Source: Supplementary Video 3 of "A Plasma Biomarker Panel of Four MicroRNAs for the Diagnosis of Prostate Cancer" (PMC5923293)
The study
The authors compare microRNAs in plasma from prostate cancer patients and healthy men, then test in cultured cells what one of them, miR-152-3p, does to proliferation and migration.

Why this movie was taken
It is one of a pair (Videos 3 and 4) from the scratch wound migration assay in LNCaP human prostate cancer cells, one with miR-152-3p mimic and one with a non-targeting negative control mimic; the caption does not say which this is. A confluent monolayer on poly-L-ornithine was treated for 1 h with aphidicolin, to limit proliferation, scratched with a 96-pin tool, then given mimic and medium with 5% serum. Unlabelled cells, single panel, IncuCyte live imaging every 2 h for 72 h; the printed clock runs from day 0, 0:00 to day 3, 0:00. Scale bar 300 µm. The paper does not explain the dark areas on both sides; they are probably software shading outside the initial scratch, not a stain.

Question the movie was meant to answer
How do the cells at the scratch edges behave over three days, and how does the width of the gap change, if at all?

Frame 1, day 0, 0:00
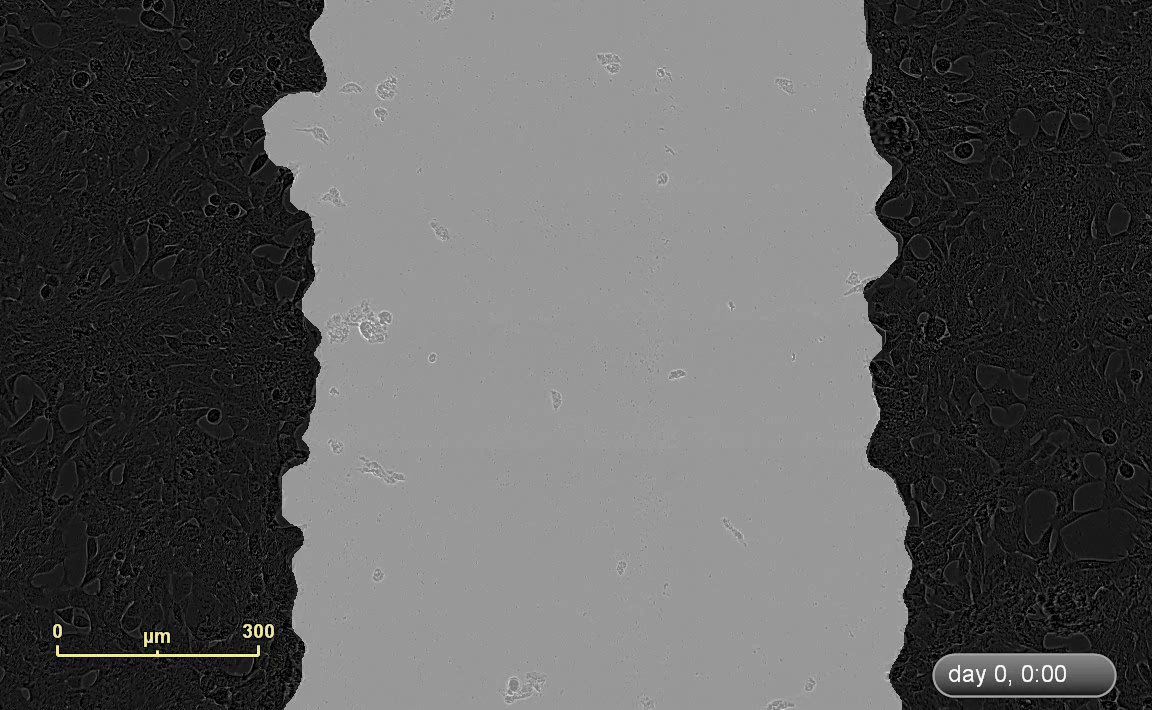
These LNCaP cells, a line from a lymph node metastasis of prostate cancer, form a sheet that has just lost its neighbours along a scratch. In other cultured sheets, a free edge releases cells from contact restraint: they push out actin-driven lamellipodia, grip the substrate through integrins and pull forward, while cell-cell adhesions decide whether they advance together or singly. LNCaP cells attach weakly, which is probably why poly-L-ornithine was used. Aphidicolin blocks replicative DNA polymerases, so early closure should reflect movement and spreading more than division, although a 1 h pulse may not suppress division for three days. The mimic, miR-152-3p or control, has only just been added; a real miRNA mimic must enter Argonaute complexes and let existing target proteins decay, so any effect should lag.

At time zero the wound is open, about 850 µm wide by the scale bar. Its margins are scalloped, as expected where cells tear away in patches, and show no clear advancing front. Behind them, spindle-shaped and polygonal cells are tightly packed but leave small smooth bare pockets, with some rounded cells. A few isolated cells and clumps remain in the gap; whether they are viable is unclear, and survivors could later contribute to filling it.

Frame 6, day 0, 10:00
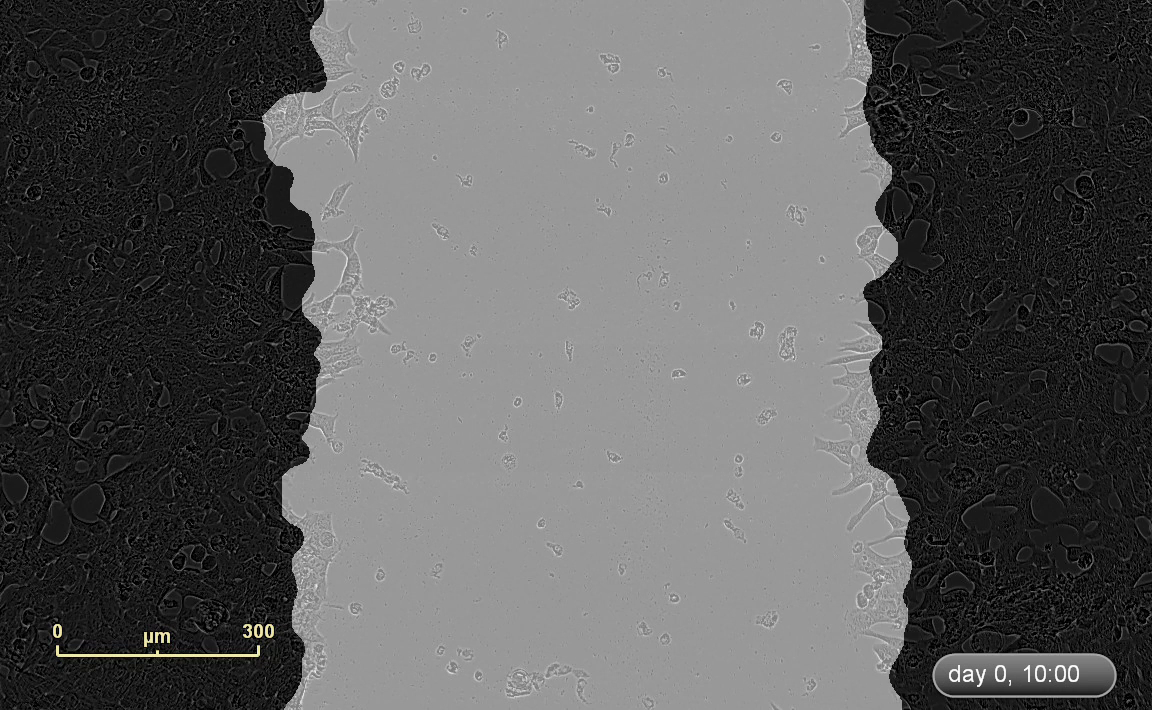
Both margins have begun to migrate within hours of wounding, and they do so as loosely joined individuals more than as a continuous sheet. Small protrusions cross the scratch line by 2 h. By 10 h, spiky, tapered cells reach mostly 30-80 µm past the fixed outline of the original wound, narrowing the gap to very roughly 750 µm. That is only a few µm per hour per side, and it is uneven. Actin-driven protrusion and adhesion to the coated substrate probably power this, with little need for division.

Some leaders stay linked to the sheet by thin processes while smooth bare pockets open just behind them, suggesting they pull forward faster than followers fill in, so cell-cell cohesion is probably weak. On the scale-bar margin one cell already goes further: probably a sheet cell, it reaches a small clump by 4 h, loses its link to the sheet by 8 h and at 10 h stands alone as a spindle with clump material attached. Just below it, edge cells have reached a large clump and joined it to the front.

More particles and clumps lie in the gap from 2 h onward, probably settled debris or detached cells. Most in the open gap neither spread nor crawl, but cells can engage those within reach of a margin; whether any hold survivors is unclear. This early motility probably precedes any substantial mimic effect.

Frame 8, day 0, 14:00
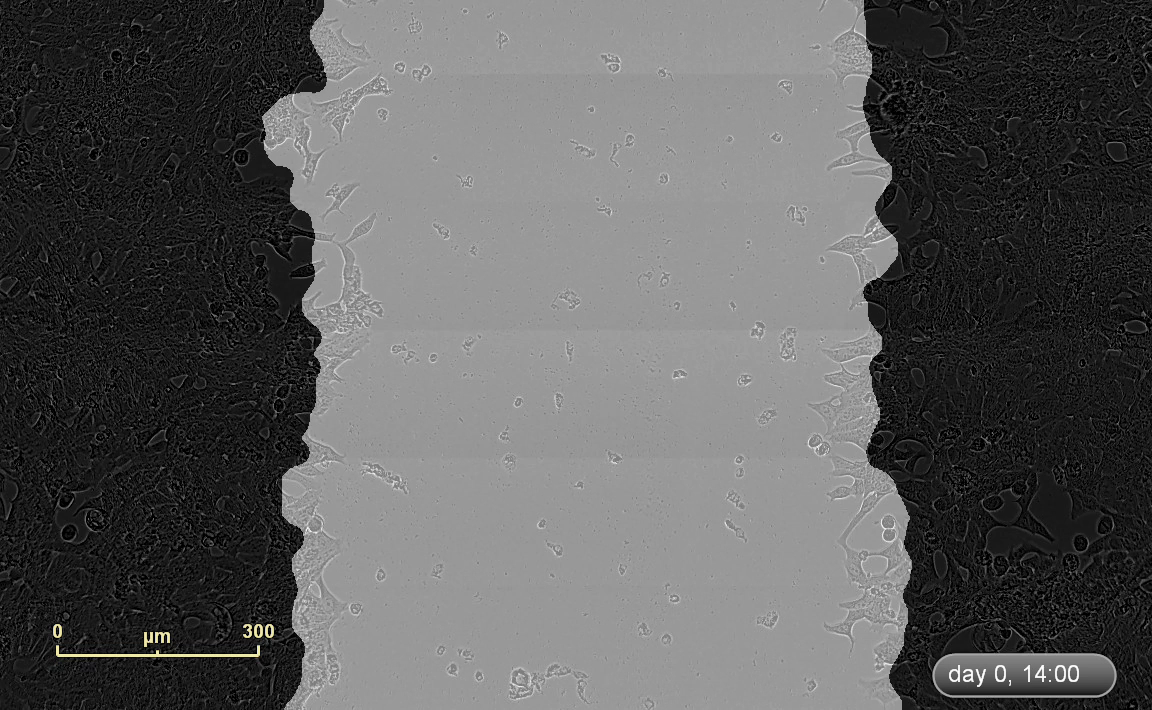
Both margins keep creeping forward, and some edge cells now appear to divide. Along the far side from the scale bar, one spread, spiky leader still present at 12 h is replaced at the same spot by a pair of touching rounded cells at 14 h. A second such doublet sits lower on the same margin. This fits mitotic rounding and cytokinesis, though detaching cells could look similar. The 1 h aphidicolin pulse therefore probably did not silence the cycle: stalled S-phase cells may have resumed replication, or cells already past S phase may have continued.

Migration still does most of the narrowing, but patchily. Upper cells on that margin become tapered and reach some 40 µm further, while the middle leaders hardly gain ground. On the opposite margin, one spindle cell stretches out ahead of its neighbours and cells fill a previously bare notch. The gap is roughly 720-740 µm. Pockets behind the edge change shape, so cells in the sheet are rearranging too.

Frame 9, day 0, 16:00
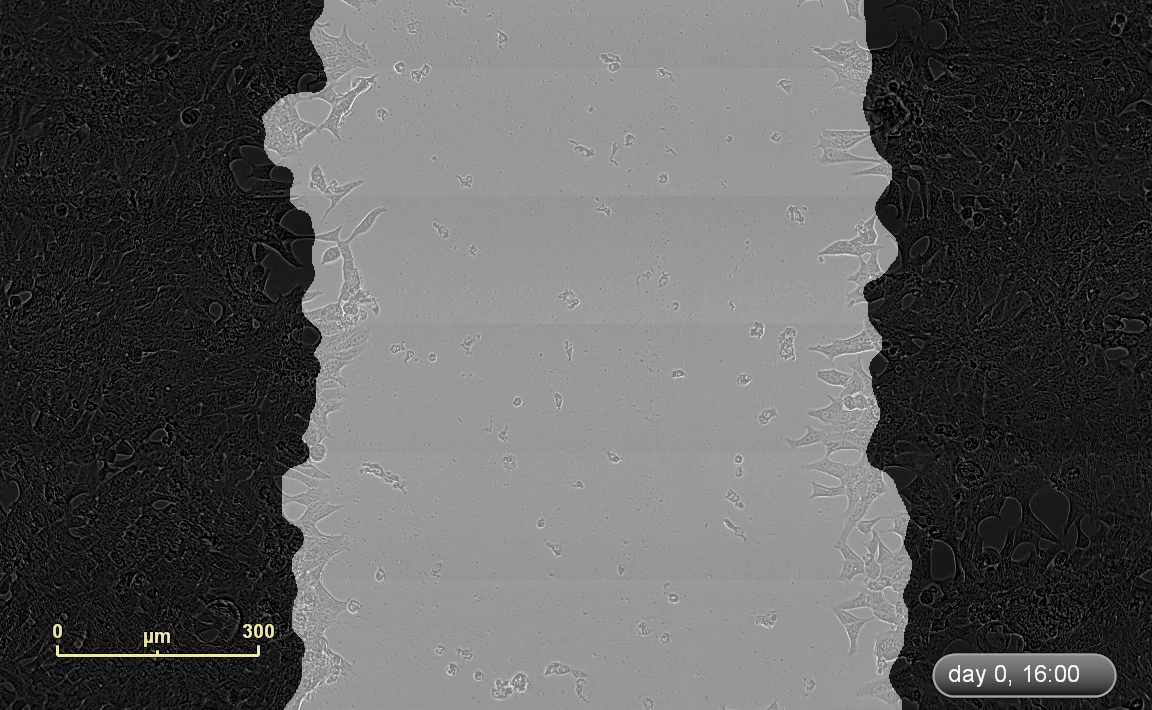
Both rounded pairs on the margin far from the scale bar have gone, and spread cells occupy their places, which strengthens the case for division over detachment. At the upper site, a flattened, spiky cell now reaches toward the gap from about where the doublet sat. At the lower site, two tapered cells stretch across the formerly bare pocket. Daughters probably rebuilt their adhesions within 2 h, so divisions can feed the front with new migrating cells. Another rounded pair has appeared just behind this edge, possibly the next division.

Several leaders on this side extend roughly 15-20 µm, and the respread cell now reaches furthest. The opposite margin gains less: one spindle cell and some lower cells push out, but an upper tapered tip retracts slightly and one edge cell has rounded up. The gap is perhaps 700-720 µm. In the sheet behind the faster margin, a large bare pocket has shrunk into smaller, smoother ones, so followers are also spreading into local free space.

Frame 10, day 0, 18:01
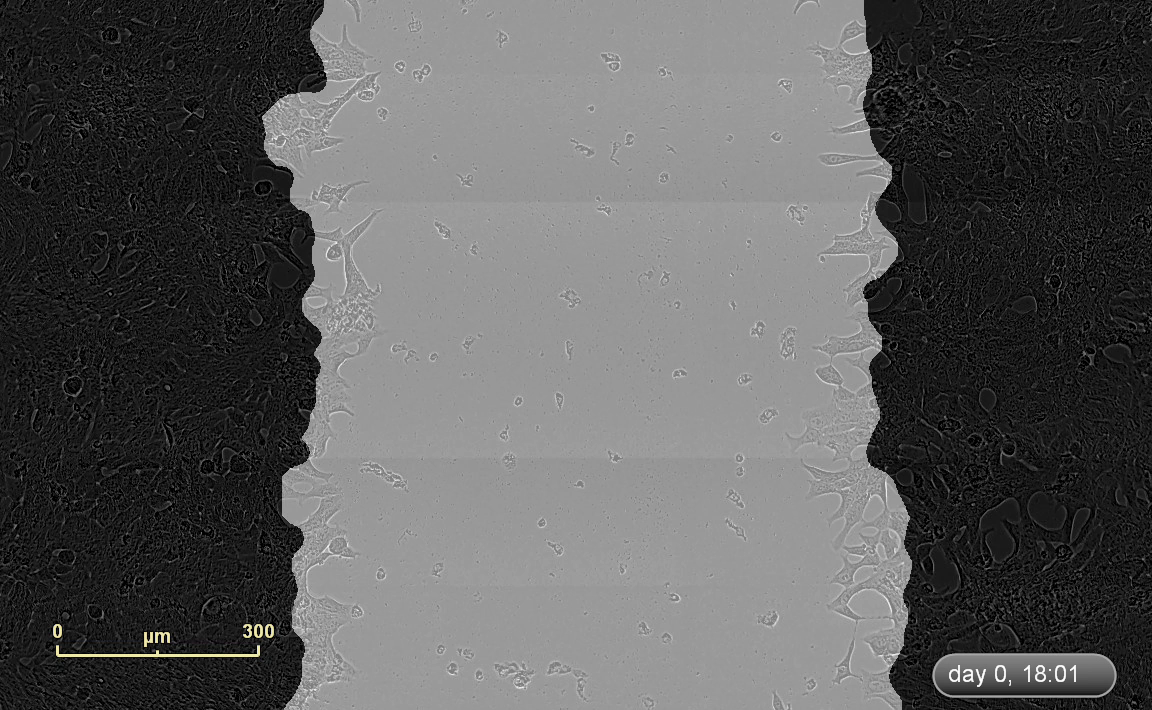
The margins spend this interval mainly spreading and rearranging, with little net advance. On the margin far from the scale bar, the rounded pair behind the edge has gone and flat cells with broad, thin lamellae fill its site, a third case that fits division followed by respreading. The foremost tips there move only about 10 µm or less, so new cell area is thickening the front more than extending it. One spindle-shaped cell nearby has turned and is tethered to neighbours by thin processes, and lower down a large bare pocket has opened inside an arching cell, both consistent with pulling across weak, few contacts.

On the opposite margin, cells have filled the upper bare pocket, while the long leaders hold or retract slightly. A few rounded cells there could be entering mitosis or loosening. The gap is about 700 µm, barely changed. Most clumps stay in place, but the one gripped by the upper leader on this margin lies some 40 µm nearer the sheet than when the cell first touched it at 12 h, so cells can drag loose material as they retract. This pause says nothing clear about the mimic.

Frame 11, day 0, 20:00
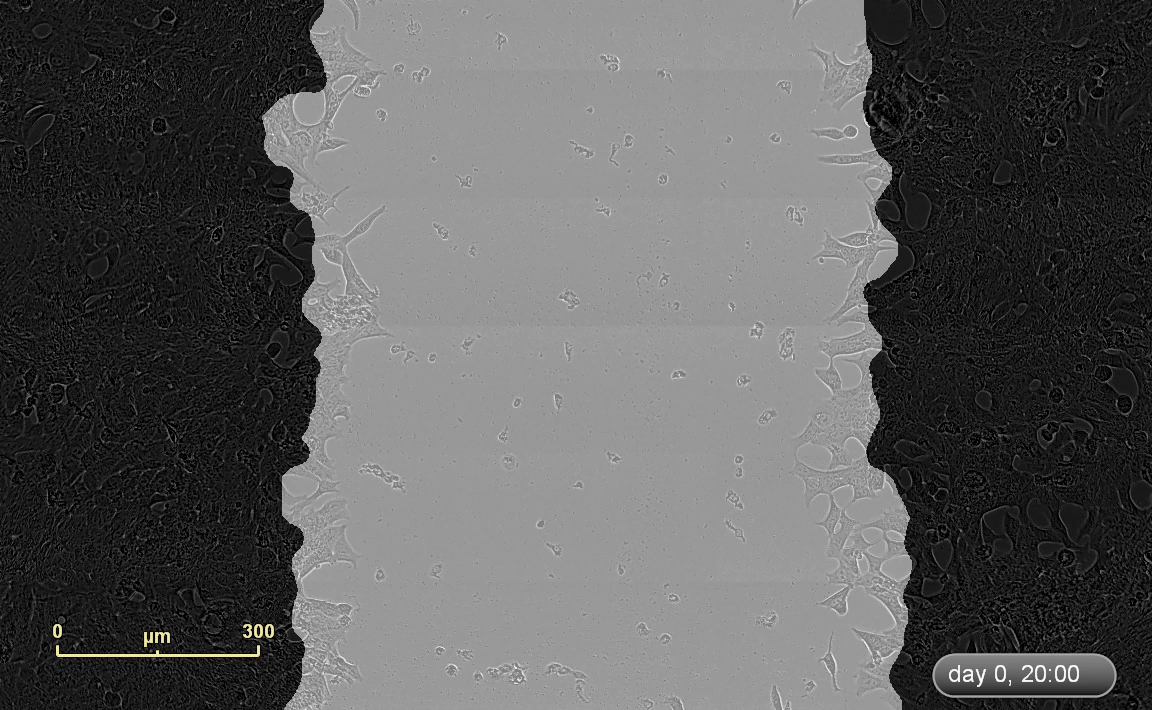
More cells now pull free of the sheet, and on the margin far from the scale bar too, further evidence of weak cohesion. High on that margin, what looks like an edge cell has moved roughly 30 µm into the gap, leaving bare substrate behind it. A smooth, round body touches its rear: perhaps a rounded cell, a dividing partner, or a large bleb from a retracting tail. Lower down, a spindle cell advances about 20 µm, and the cell arching around the large pocket loses its gap-facing bridge. Midway, a leader retracts about 15 µm as cells there flatten together around a new pocket.

On the opposite margin, the small clump-bearing cell that had stood alone since about 8 h now lies back against the sheet, so leaving it can be temporary. One tapered tip extends about 25 µm, while a large bare pocket opens behind upper cells. Two rounded cells are replaced by spread ones, so they were not simply detaching. The gap narrows slightly, to perhaps 680-700 µm.

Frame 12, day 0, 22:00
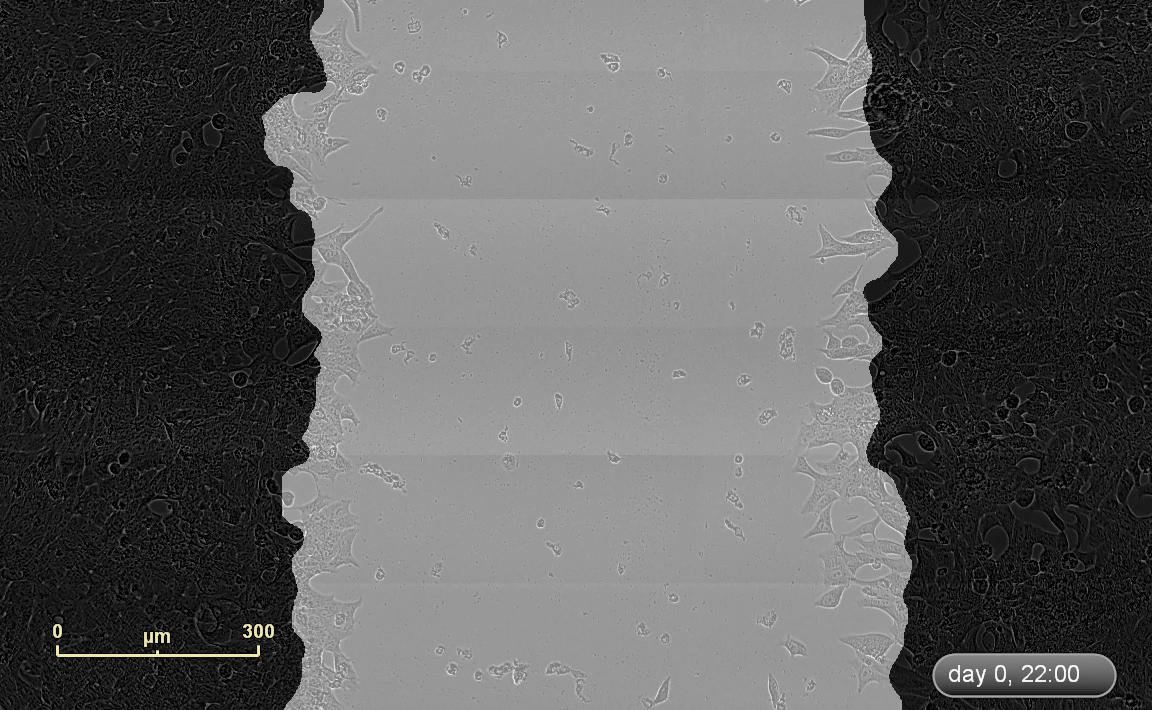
Movement is becoming more individual, while division continues at the edge. On the margin far from the scale bar, a spindle cell tethered to its neighbour has lost that link and become two touching oval cells, probably daughters of another division. More rounded cells also show in the shaded sheet, perhaps further mitoses. High on this edge, the cell I described as pulling free now joins the sheet by a thin tail and its round companion is gone, so that separation was incomplete or brief.

Near the bottom, a spindle cell has probably crawled about 50 µm into the gap and now stands alone. Farther into the gap, a second tapered cell, in view at the field's lower edge since 18:01, has moved further into the field with a clump touching its rear, so not everything out there is passive debris.

The opposite sheet closes its large upper pocket, but one spiky leader below withdraws. With some tips retracting on both sides, the main fronts gain little; the gap stays near 680-700 µm.

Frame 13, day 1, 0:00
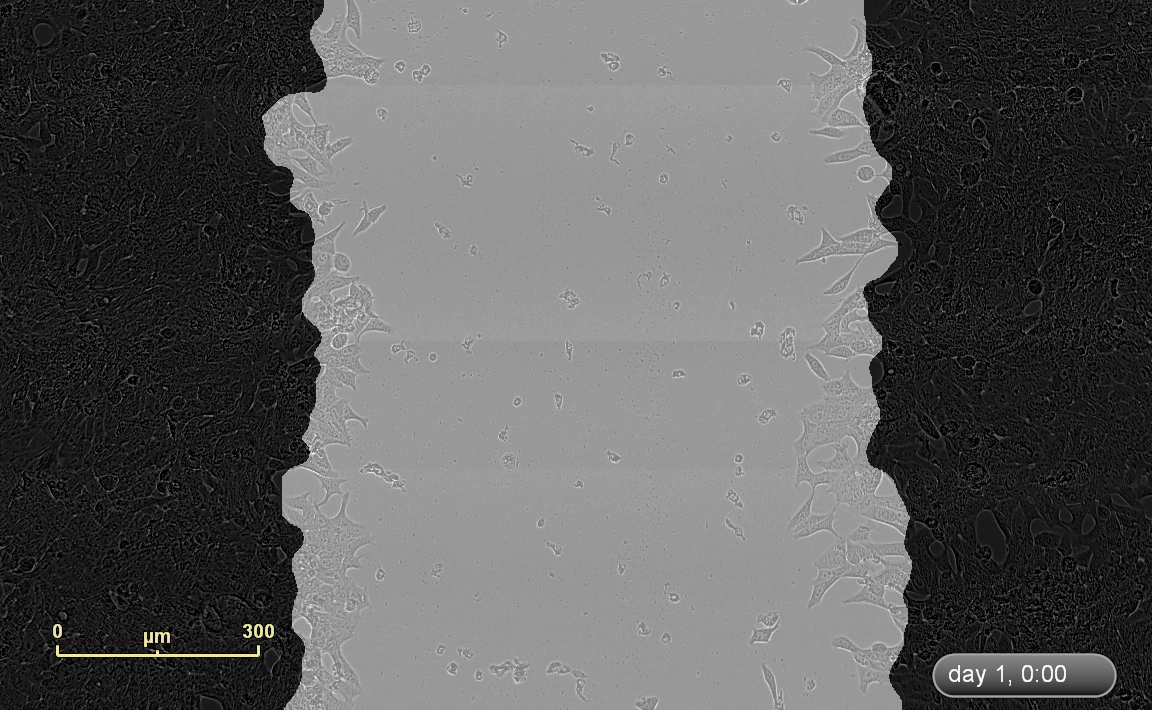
More cells break contact with the sheet and crawl as individuals, now including a long-established leader. On the scale-bar margin, the long leader's tip has barely moved, but what is probably its body has pulled up behind it and lost its rear connection, leaving a tapered cell free in the gap. This fits weak cohesion: a front adhesion holds while contraction frees the tail. Near the bottom, a lone spread cell has probably moved about 45 µm farther into the gap, against one of the passive clumps.

The far margin's oval pair has separated. One cell becomes a free spindle pointing into the gap and the other flattens onto the sheet, further support for division; siblings may end up inside or outside the sheet. New rounded cells on both margins may be entering mitosis. Several far-margin leaders extend roughly 20-25 µm, some trailing thin tethers. At one day the main gap is perhaps 660-680 µm, so closure remains slow.

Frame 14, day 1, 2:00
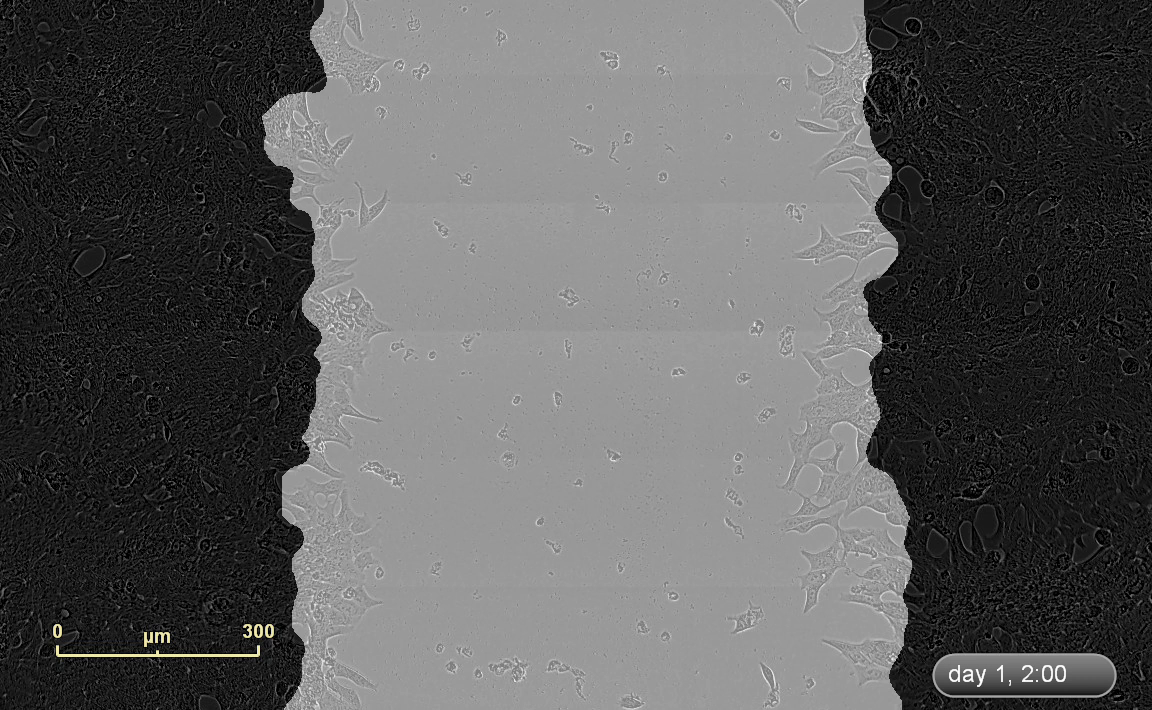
Separation from the sheet proves reversible, so individual cells are alternating between free crawling and reattachment. On the far margin, a free spindle cell beside the middle of the sheet now touches the flattened cells below it through a broad base. Just above, a tapered cell has broadened while keeping a thin tether. New contacts can therefore form, although they probably remain weak: lower down, cells stretch into narrow bridges as pockets open between them.

On the scale-bar margin, the free cell gains little ground but now has two diverging arms, probably competing protrusions in a cell without neighbours to set its direction. The lone cell near the bottom shifts roughly 20-25 µm inward, apparently with the clump it touched, so that clump may be being dragged.

Several rounded cells on both edges have been replaced by spread ones, consistent with further divisions. Leaders on both sides extend roughly 15-20 µm, leaving a gap of perhaps 640-670 µm.

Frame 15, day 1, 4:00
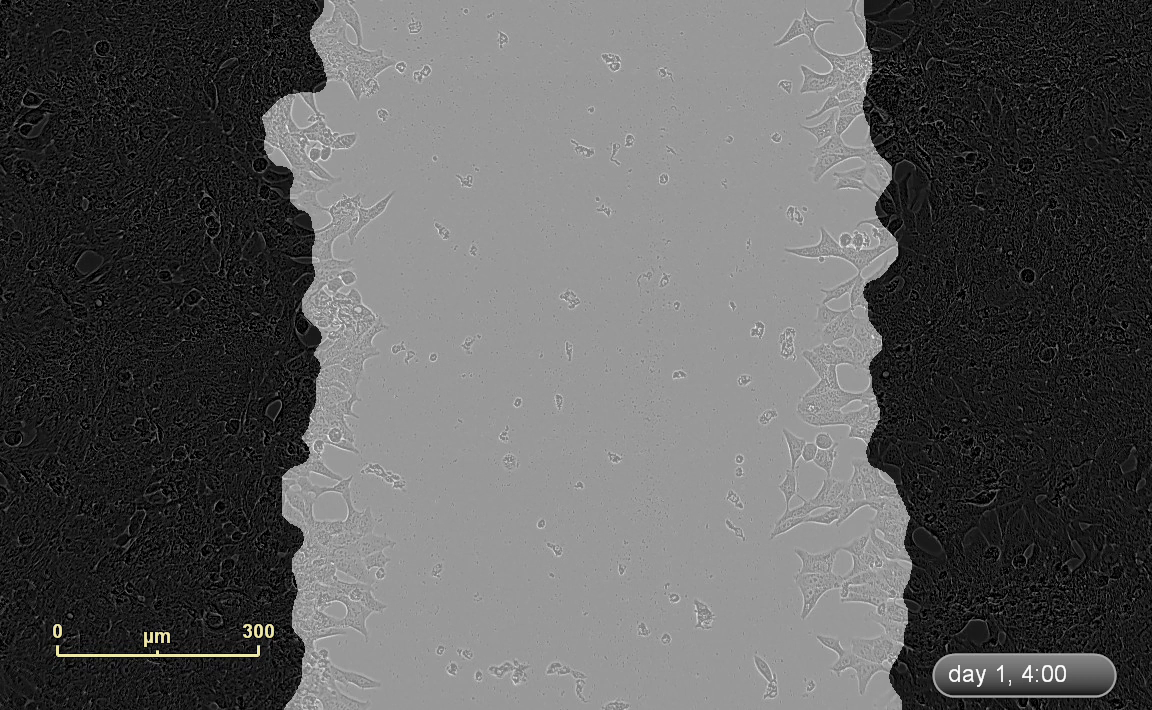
The front is remodelling its contacts more than advancing. On the far margin, below the middle, the cells that arched around bare pockets have lost their link to the sheet above, and their group now joins it only lower down through narrow bridges. Contraction probably broke a few weak contacts while substrate adhesions held. Two touching round cells now sit within that group, and others appear on a leader higher up and on the scale-bar margin, probably further mitoses, though loosening cells could look alike.

On the scale-bar margin, the two-armed free cell now has a single long axis and touches the sheet at its rear, so one protrusion has probably won. Lower down, a long leader tip withdraws roughly 30 µm. Gains elsewhere, about 10-15 µm at the foremost far-margin tips, largely offset this, leaving the gap near 640-660 µm.

Near the bottom, the cell-and-clump aggregate appears about 65 µm farther inward while neighbouring clumps stay put, so active hauling is likelier than general drift.

